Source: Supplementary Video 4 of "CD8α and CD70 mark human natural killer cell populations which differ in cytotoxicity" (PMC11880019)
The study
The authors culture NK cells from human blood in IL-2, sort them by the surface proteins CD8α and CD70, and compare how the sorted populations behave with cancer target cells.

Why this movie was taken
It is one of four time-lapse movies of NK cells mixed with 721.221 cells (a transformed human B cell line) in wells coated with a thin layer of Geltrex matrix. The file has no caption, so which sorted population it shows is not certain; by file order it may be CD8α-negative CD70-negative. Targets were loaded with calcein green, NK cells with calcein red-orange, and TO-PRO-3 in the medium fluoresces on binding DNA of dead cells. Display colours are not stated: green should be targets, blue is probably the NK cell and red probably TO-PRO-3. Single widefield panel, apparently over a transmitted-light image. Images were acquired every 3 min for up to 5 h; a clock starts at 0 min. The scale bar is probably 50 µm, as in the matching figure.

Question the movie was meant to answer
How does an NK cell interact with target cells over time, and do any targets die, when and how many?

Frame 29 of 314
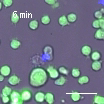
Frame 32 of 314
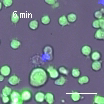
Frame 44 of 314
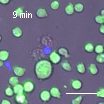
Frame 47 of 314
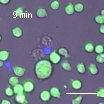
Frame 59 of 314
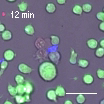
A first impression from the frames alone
Two corpse types: calcein-free cells that stain with probable TO-PRO-3, and calcein-free cells that keep a smooth outline and stay almost unstained. Seen: the first, second and fourth victims become granular ghosts and gain tint. The third loses calcein by 12 min, keeps a sharp rounded outline and is nearly unstained at 50 min. The fifth loses calcein by 36 min and also stays sharp-edged and pale. Stained and unstained corpses lie side by side in the same images, so display scaling cannot be the sole cause. Established: the two dyes differ in size, charge and direction of movement, and cells can repair perforin-type membrane damage. Inference: the pale cells may have been briefly permeable, lost calcein, then resealed or stayed only weakly leaky, with granzymes perhaps finishing the death. A dye-free pale cell may therefore not be fully lysed. Blocked DNA access, DNA loss or focus could also explain it.

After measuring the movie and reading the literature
Killed cells take up death dye very unevenly
Of five cells that die around one killer cell, one large corpse keeps a sharp edge and some of its live-cell dye and barely takes up the death dye for 38 minutes, but whether its membrane resealed, leaks slowly or hides its DNA was not tested.

Untested first: no dye was added late, no detergent was used, and only merged 104-pixel display movies exist. Resealing, slow leak and blocked DNA access cannot be told apart here.

What is seen. Five B-lymphoma targets die around an NK cell in 18 time points. A second NK cell comes close at about 33 min, so the fifth death is less surely the same killer's. At the last usable points red excess is 38 and 35 in the first and second victims, 14 in the fourth, 9 in the fifth and 5.5 in the third. They differ within one image, so display scaling is not the cause. One of five, the third, is nearly unstained for 38 min. Two of five, the third and fifth, keep darker, sharper edges.

What goes against two types. The fifth was watched for only 14 min and at that age is no paler than the fourth. The third is not calcein-free: its green excess declines from 15-20 to about 8, and red rises slowly. Its slope differs from the fourth's by only about 1.6 standard errors, and their values overlap when discs are moved. At 44 min the fourth even reads lower, where the blue NK cell overlaps it.

What goes against a simple continuum. Edge sharpness splits 2 from 3, nearly without overlap. Of four pale corpses followed for about 24 min or more in three movies, only one turned clearly red (Video 3, from 3 to 33 over about an hour); three stayed low. Pale as a stage before red therefore rests on one clear example. A weakly red corpse already present in Video 2 shows that staining can be weak for other reasons.

In print. Fig. 5A draws grey then red and ends time to kill at grey; Fig. 5B shows the third victim as kill 3 in the CD8α+CD70+ row. The paper does not measure staining delay. PMC2980494 already reports slow partial and instant complete calcein loss in NK victims; PMC3171411 reports DNA-dye exclusion after perforin. What is left is the pairing of the two dyes in the same corpses, in few cells.

I favour a graded difference in leakiness at about 50%, with resealing at about 20%. For these movies only: a calcein-poor target without TO-PRO-3 in the first half hour is not thereby shown to be alive, nor to be fully lysed.

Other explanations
1. Transient hole, then resealing (about 20%). For: V3 keeps a sharp edge and some calcein and stays nearly unstained; 3 of 4 long-followed pale corpses stay low. Against: V3's green keeps falling and red rises slightly, so it is not fully sealed. Untested; 3 min sampling hides brief influx.
2. Residual calcein or display mixing masks red (about 10%). For: V3 was near-saturated green (247-252) before death and R-G stays negative. Against: R-B is low too, and P2 stains clearly with G-B 14-20.
3. Focus, size or DNA access (about 15%). For: V3 is large (edge radius about 7 px against 5-6); widefield 10x. Against: its edge is sharp beside stained corpses, so gross defocus is unlikely; DNA access is untested.
4. A truly distinct death route, such as apoptotic rather than lytic (about 5%): the edge split fits; no caspase or granzyme marker.
V5 is explained by short follow-up. Global display scaling is rejected: corpses differ within one image.

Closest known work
Nearest: PMC2980494 (opened). NK killing of 293T in microwells, 117 events: partial calcein drop then slow leak, about half with blebbing, against near-instant complete loss with swelling and bursting (about 30%). Same: two lysis speeds, residual calcein. Differs: no impermeant DNA dye in the passages read, other target line, and the smooth V3 does not bleb. Left as new: pairing calcein loss with later DNA-dye uptake in the same corpses, here 1 clear low-staining victim of 5.
PMC3171411 (opened): perforin doses that deliver granzyme leave targets excluding propidium iodide and Sytox Green. Purified perforin, no calcein-loss corpse.
PMC8984481 (opened): review of perforin-triggered repair and recovery; plausibility only.
PMC8008054 (opened): similar calcein/To-Pro-3 assay with 721.221; passages read do not compare stained and unstained corpses.
PMC3464457 (opened): slope of calcein loss indicates rate of death.
PMC4820656, PMC13017253 (opened): method background.
PMC6122987: search hit, not opened.

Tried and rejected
R-G alone: confounded by residual green, so R-B was used beside it; R-B is spoiled by overlapping NK blue, so V3 at 24-30 min was dropped from the fit. Disc shift and resize done; ranges of V3 and V4 overlap. Comparing V1-V5 with the bright dead cell in Video 3 withdrawn, because display scaling differs between movies; within Video 3 that cell is 96-104 against at most 33 for the three victims measured. The weakly red dead cell in Video 2 (14-20) shows that even cells dead from the start can stain weakly. V5 as a second unstained case rejected on age. Tracking all Video 1 victims abandoned.

